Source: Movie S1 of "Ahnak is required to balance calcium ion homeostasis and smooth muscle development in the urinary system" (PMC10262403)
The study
The authors compare kidneys and ureters of wild-type and Ahnak knockout mice, using histology, RNA sequencing and calcium imaging, to ask what the Ahnak protein does in the developing urinary system.

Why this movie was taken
It is part of a functional test of smooth muscle cells isolated from the proximal ureter and cultured. Cells are loaded with Fluo-4 AM, a calcium indicator dye (green, brighter when cytosolic calcium rises; the paper calls this the GFP signal), and treated with CaCl2. There is one movie of wild-type cells and one of Ahnak knockout cells; file order suggests this is the wild-type one, but no label in the frames confirms the genotype. Single panel, one green channel, 512 by 512 pixels, 120 frames about 0.86 s apart; the printed clock runs from 0 to 1 min 42.7 s. The moment of CaCl2 addition is not marked, and no scale bar is visible.

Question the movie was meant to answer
Does the Fluo-4 signal in the cell change after CaCl2 treatment, and if so how, when and where?

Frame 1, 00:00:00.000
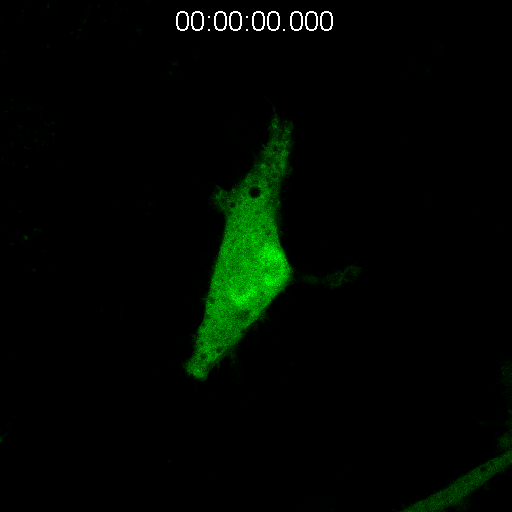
A smooth muscle cell from the proximal ureter lies spread on the dish, with a broad body, tapering ends and a thin side process; part of a slender second cell lies nearby. In the ureter wall, such cells contract in sequence to push urine toward the bladder. Calcium drives each contraction: it enters mainly through voltage-gated L-type channels, with sarcoplasmic reticulum stores contributing to a degree that varies among species, and calcium-calmodulin then activates myosin light-chain kinase. Pumps and exchangers afterwards return calcium to rest. Added CaCl2 steepens the inward gradient, testing how much calcium the cell admits and how well it clears it. Ahnak is of interest because, in heart muscle, it binds the L-type channel's β subunit.

The cell now holds a moderate Fluo-4 signal throughout its cytoplasm, a starting level for comparison, though not certainly an untreated one because the addition is unmarked. Brighter patches in the central body probably flank the nucleus and may reflect dye trapped in organelles or greater thickness as much as higher calcium; Fluo-4 brightness alone cannot separate these. Small round dark spots exclude the dye and are probably vacuoles or lipid droplets. One frame cannot show whether calcium is steady or already changing.

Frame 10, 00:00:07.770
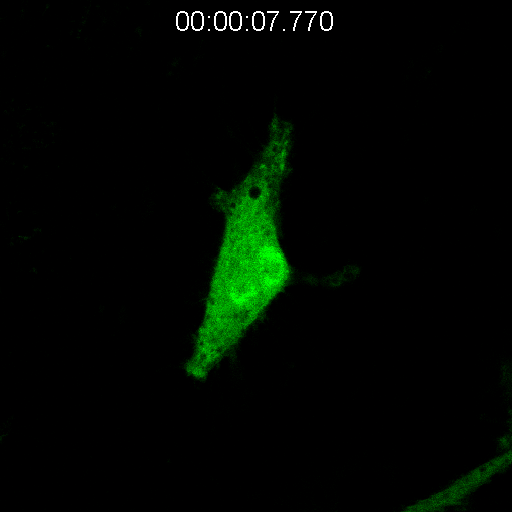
The cell stays near its starting calcium level for about six seconds, then its Fluo-4 signal begins to rise through the central body, reaching about 12% above the start by 7.8 s, most clearly in the patches presumed to flank the nucleus. The core of the slender neighbour brightens by about a tenth over the same moments, while the thin side process does not. Two cells rising together would fit a change in the shared bath, such as added calcium entering both across the membrane, but could also come from a disturbance common to the whole dish.

A small focal shift is a real alternative: the cell's thin flank starts to lose signal at about 5 to 6 s, slightly before or together with the central rise, and bright specks appear in the upper arm, as if a slightly higher slice of both cells were in view. Adding fluid could cause that, though no addition is marked. The cell's ends hold, so it has not visibly shortened; in smooth muscle, force generally lags calcium because myosin must first be phosphorylated.

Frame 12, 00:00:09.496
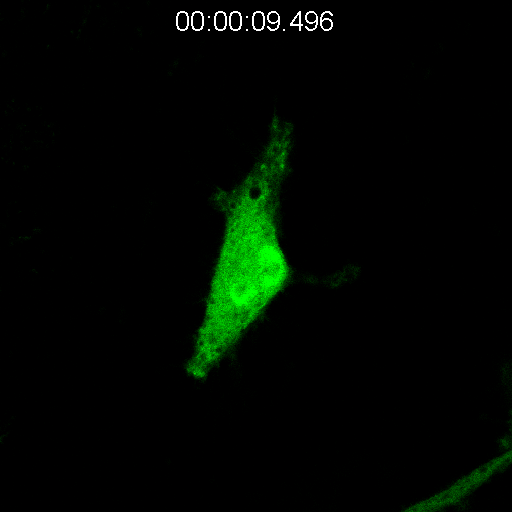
The cell's central Fluo-4 signal keeps climbing over these 1.7 seconds, so the rise is more than a one-frame flicker. Both presumed perinuclear patches brighten and widen, the lower one now curling around a dimmer spot, and the surrounding body brightens more modestly. If this is calcium, the cell is gaining it faster than its pumps and exchangers remove it, with the largest gain where reticulum and mitochondria are probably dense.

The thin parts of the cell argue for caution. The upper arm loses diffuse signal, the side process dims slightly, and the fine fringes along the lower edge fade. Calcium entering across the whole membrane would be expected to raise thin regions quickly, because they have much surface for little volume. Thick regions gaining while thin, substrate-hugging regions lose fits a focal plane moving upward, so that alternative is now stronger, though a real central rise could coexist with it. The cell has not visibly shortened.

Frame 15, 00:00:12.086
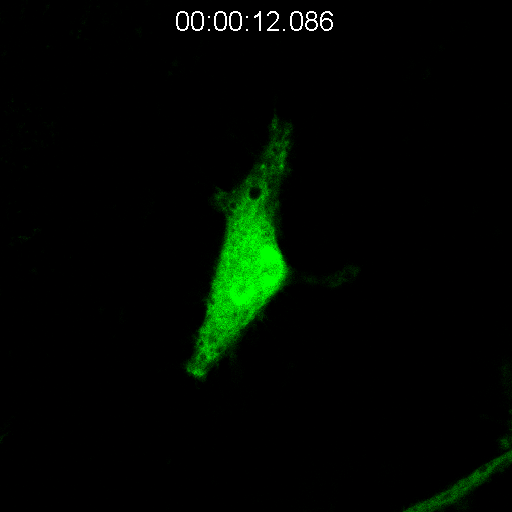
The cell's central Fluo-4 signal climbs gradually through these 2.6 seconds, now extending beyond the two bright patches into the cytoplasm between and around them. The slender neighbour's core climbs with it, so the change is shared by both cells. If this reflects calcium, influx or store release is still outpacing clearance in both. No travelling front is visible: regions along the cell rise at nearly the same time. The slow climb looks unlike the rapid upstroke that action potentials evoke in intact ureter muscle, and would better suit sustained entry. The brightest patches are at the display limit, so further rises there may be hidden.

Yet both cells also narrow: the flank where the side process emerges loses about a quarter of its signal and draws in slightly, and the neighbour's margins dim as its core brightens. The side process and upper arm stay dim. Narrowing with a brighter core could be local contraction thickening the cells, but faint specks on the dish outside the cells are also slightly dimmer than at the start, which contraction would not explain and a rising focal plane would. The tips hold position, so there is no measurable shortening.

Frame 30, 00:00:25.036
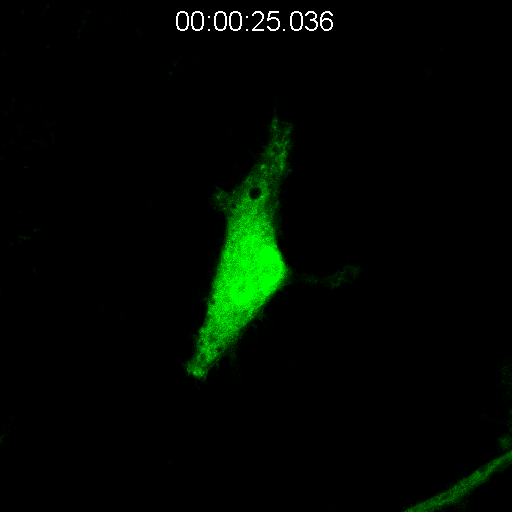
The cell's central Fluo-4 signal rises further until about 15 to 20 s, when the mid-body stands nearly 60% above its start, then holds high to the end of this 13-second interval. The two bright patches broaden and nearly join, and the dimmer spot inside the lower one fills in. The slender neighbour's core follows the same course, reaching about a third above its start. If this is calcium, entry or release has probably come close to balance with pumps and exchangers in both cells, giving a sustained elevation instead of a brief spike. Display clipping could also flatten a continuing rise. If the nucleus lies between the patches, as presumed, calcium may also be passing through its pores, but its position is unconfirmed.

The thin parts do not share the gain: the side process hardly changes, and the flank sinks to about half its starting signal as both cells reach their narrowest. The large vacuole-like spot stays sharp, but if it spans much of the cell's depth it would do so through a small rise in focus, so that alternative remains strong. The cell's ends hold, with no measurable shortening; firm adhesion to the dish could mask tension.

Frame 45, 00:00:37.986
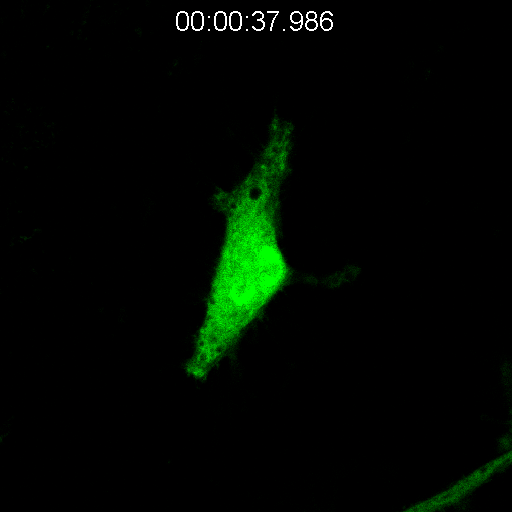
The cell's central Fluo-4 signal stays elevated but eases slightly over these 13 seconds. The two bright patches draw back a little and separate more clearly, and the cytoplasm between them dims, gradually and without a sharp drop. If this is calcium, pumps in the plasma membrane and reticulum, with sodium-calcium exchange, are probably now removing slightly more than enters; calcium-dependent inactivation of L-type channels could also reduce entry. The decline is far slower than the recovery expected after a single brief spike, and no repeated transients appear.

While the centre eases, the thin parts recover: the flank regains about a fifth of its signal and fills outward a little, the upper arm and side process brighten slightly, and the slender neighbour dims in its core but widens, keeping its total signal. Simple bleaching would not redistribute signal this way. A slow return of focus toward the thin, lower parts of both cells fits well; relaxation of a slight local contraction, or calcium evening out along the cell, fits less completely. The cell's ends stay put, so there is still no visible change in length.

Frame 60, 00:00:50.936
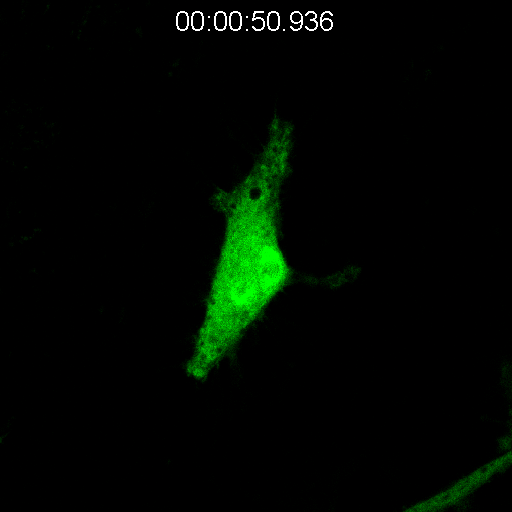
The cell's central Fluo-4 signal keeps easing down over these 13 seconds, gradually and without any new transient. The two bright patches shrink, the dimmer spot inside the lower one shows again, and a less saturated area opens within the other. If this is calcium, clearance by pumps and exchangers probably still slightly exceeds entry, so the cell is relaxing slowly from a sustained elevation. Both patches remain well above the surrounding cytoplasm, as they were at the start, which fits a lasting local store of dye or greater thickness there as well as higher calcium.

The side process brightens by about a tenth while the body dims, and the flank beside it gains nearly a fifth, so bleaching cannot be the main explanation and a continuing return of focus toward thin parts is likely to contribute. The large vacuole-like spot stays sharp and fixed. The cell's ends also hold, so the falling signal brings no visible lengthening, just as its rise brought no shortening.

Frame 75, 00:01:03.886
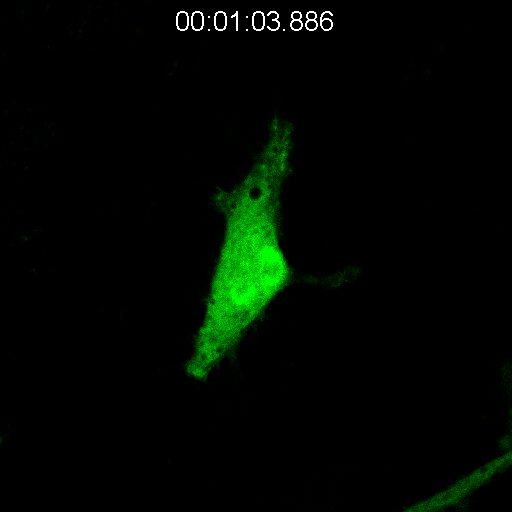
The cell's slow decline continues for most of these 13 seconds, taking the mid-body down by a further 4% or so to a low at about 60 s, and only then levels, with a slight upturn at the end and no new transient. Both bright patches follow, and the lower one still curls around its dimmer spot. If this is calcium, entry and removal by pumps and exchangers are approaching balance, in a steadier state rather than one spike and recovery. Steady illumination should have kept bleaching the dye, so the levelling makes bleaching a weaker explanation for the earlier fall, unless a small calcium gain is now offsetting it.

The thin side process holds while the body declines, then begins to fade as the body steadies. That recalls the opposite changes seen during the first rise, so a slight depth shift remains possible. The cell's ends stay anchored, with no measurable shortening.

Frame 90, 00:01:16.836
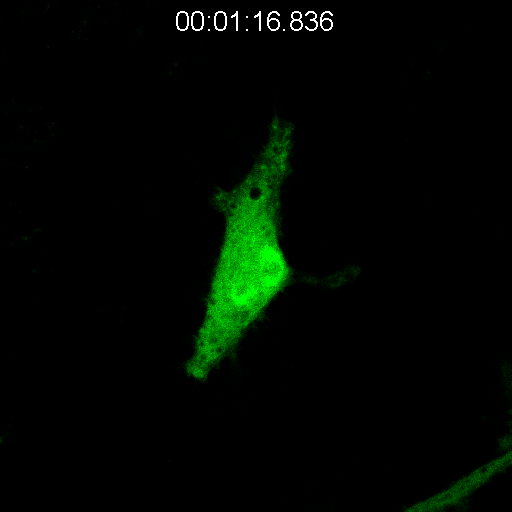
The cell shows a small second rise rather than a flat plateau: the lower bright patch gains about 4% and the mid-body about 1% by 67 to 70 s, and then both fall, the patch by nearly a tenth and the mid-body by about 5%, by the end of the interval. No spike, wave or regular oscillation appears. The larger patch loses some of its most intense area, and the lower one again shows a clear crescent around its dimmer spot. If this is calcium, entry briefly edged ahead of clearance before removal gained the upper hand again.

The thin side process does the reverse, dipping by about 6% as the patches peak and recovering as they fall. A calcium change shared through the cytoplasm would be expected to move both the same way, so a small drift in depth, up and then down, explains this second hump better, and bleaching does not. The large spot and both cell ends stay in place, so the cell still shows no measurable contraction or relaxation.

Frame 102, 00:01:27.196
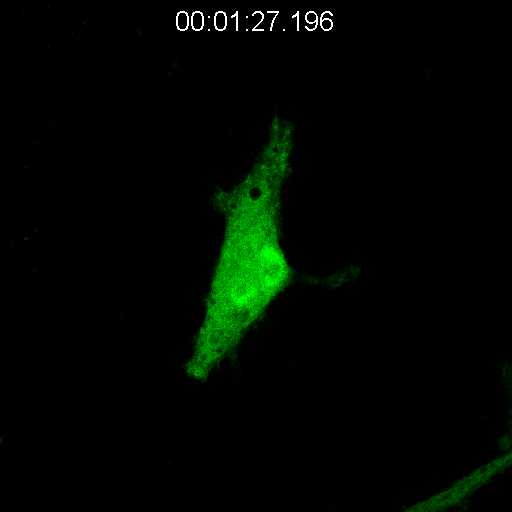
The cell's Fluo-4 signal keeps falling over these ten seconds, the mid-body losing about 8%, so the plateau did not hold. The larger bright patch now surrounds a dimmer interior and the lower crescent thins, all gradually and without a spike or wave. If this is calcium, pumps and exchangers are probably removing a little more than enters. The dimmer interior could be an organelle that holds less dye, previously masked by a signal near the display limit, rather than a new structure.

The side process brightens by about a tenth and the flank beside it also gains, while the cytoplasm around the large vacuole-like spot dims less than the patches. Such opposite changes do not fit simple bleaching, but a further return of focus toward the thinner, lower parts of the cell could produce them, and bleaching may add to the central loss. The patches still exceed their surroundings, and the cell's ends stay anchored, so there is no visible change in length.

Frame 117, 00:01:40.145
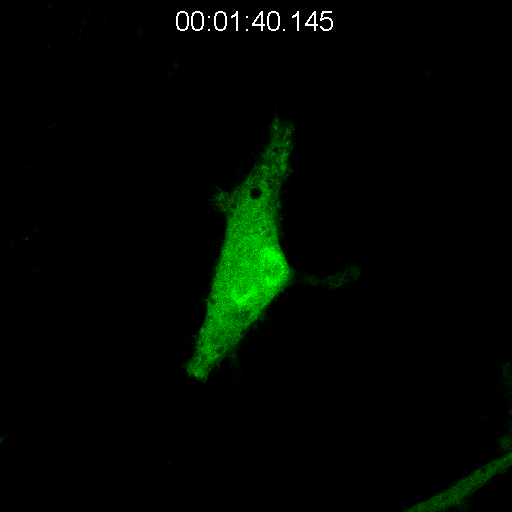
The cell's central Fluo-4 signal falls a little further, by about 4%, to a low near 94 s, then edges back up slightly, with no spike or wave. About four-fifths of the mid-body's original rise has now been reversed, so the fall of the previous interval was a real continuation of recovery. The dimmer interior of the larger patch persists, and the lower crescent looks slightly fuller at the end.

If this is calcium, clearance has nearly caught up and entry and removal are close to balance late in the recording. Over the whole record, the cell shows one slow central rise and a longer decline, interrupted by a small hump, to slightly above its start. That pattern suits slow entry met by pumps and exchangers better than repeated action potentials. However, the slender neighbour's core has risen and fallen with this cell, while the thin flank has faded and is now back to about nine-tenths of its starting signal. Focus therefore still limits the reading, and the unmarked CaCl2 addition leaves the cause unproven. The cell's anchored ends show no measurable shortening.

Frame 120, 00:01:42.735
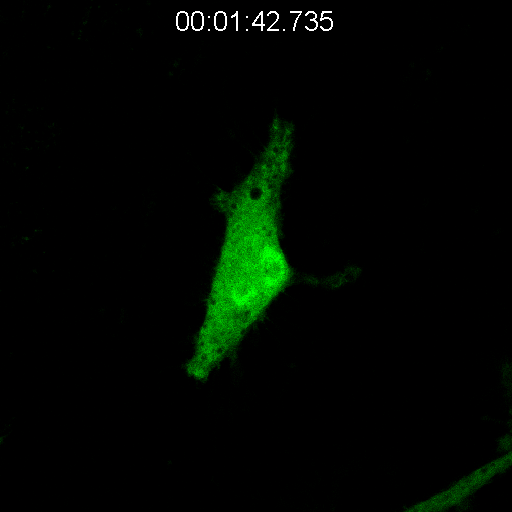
The cell ends the recording without a new calcium event: its Fluo-4 signal stays level over these last 2.6 seconds, with differences no larger than the frame-to-frame flicker. Both bright patches persist, and the mid-body remains about a tenth above its starting level, so the recording stops with calcium entry and clearance apparently close to balance and recovery nearly, but not fully, complete.

The slender neighbour and side process are steady, and the cell's ends remain anchored, so there is still no visible contraction. The movie alone cannot show whether Ahnak shapes this behaviour. That needs the knockout recording, a marked CaCl2 addition, and ideally a calcium-insensitive dye in the same cell to separate calcium from focus and thickness.

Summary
Ureter smooth muscle contracts when calcium enters, mainly through L-type channels, and activates myosin light-chain kinase through calmodulin; pumps and exchangers then restore rest. At 0 s the cell holds a moderate Fluo-4 signal, with two brighter patches presumed to flank the nucleus. The central signal begins rising at about 6 to 7 s, is clearly higher by 12.1 s and is highest from about 15 to 26 s, when the mid-body stands nearly 60% above its start. It then falls slowly, with a small second hump near 67 to 70 s. By 102.7 s about four-fifths of the rise has been reversed, leaving the mid-body about 13% above its start. If this is calcium, entry or release first outpaced clearance, which then caught up over more than a minute. No wave, spike train or whole-cell shortening appears. However, the thin flank falls to about half its signal as the centre brightens and returns as it fades, and the slender neighbour's core brightens by about a third while its margins dim. Faint specks on the dish outside the cells also dim slightly and recover. This shared, reversible pattern suggests that a focal shift contributed substantially.

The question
Partly. The Fluo-4 signal changes: it rises from about 6 to 7 s, peaks at about 15 to 26 s and declines gradually to near its starting level by 102.7 s. The rise is strongest in the central body and its two patches (compare 0, 12.1, 25.0, 50.9 and 102.7 s); the neighbour's core rises and falls with it, but the side process does not. The authors describe a significant increase in wild-type cells and none in knockout cells. The companion movie, presumably the knockout, nevertheless shows a smaller central rise, about 20% in the brightest cell body, starting at about 12 s, again with dimming margins. So the difference between the movies is one of size, and both may include a depth change. The movie does not show that CaCl2 caused the rise, because the addition is unmarked. Fluo-4 brightness also depends on optical path length and dye concentration (PMC10880540). Clipping in the patches hides the true peak. File order and the authors' descriptions fit wild type, but no label confirms it, and one recording per genotype cannot establish Ahnak's role.

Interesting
1. The cell's flank, where the side process emerges, draws in slightly by 12.1 s, most by about 17 to 25 s, and returns by 102.7 s. It could be local, reversible contraction, or a higher, narrower optical slice. The neighbour narrows at the same time, which favours the slice. Confidence is high for the change, low for contraction. Test with z-stacks, a membrane dye and a myosin inhibitor.

2. The perinuclear patches are bright before the rise and remain so afterwards. They could be dye held in reticulum or mitochondria, thicker cytoplasm, or lasting high local calcium. Confidence is high for persistence, low for cause. Test with organelle dyes and a ratiometric indicator.

3. The neighbour's core brightens at nearly the same time as the main cell, while its margins dim and it looks narrower. Both cells may be answering one bath change with calcium entry, or sharing a focal shift, or both; I favour a large share of focus, with moderate confidence. In cortical neurons, loss of Ahnak lowers L-type current (PMC6692256), so a real difference in entry between genotypes is plausible. Test with autofocus, a calcium-insensitive dye, marked CaCl2 and vehicle additions, and many cells.

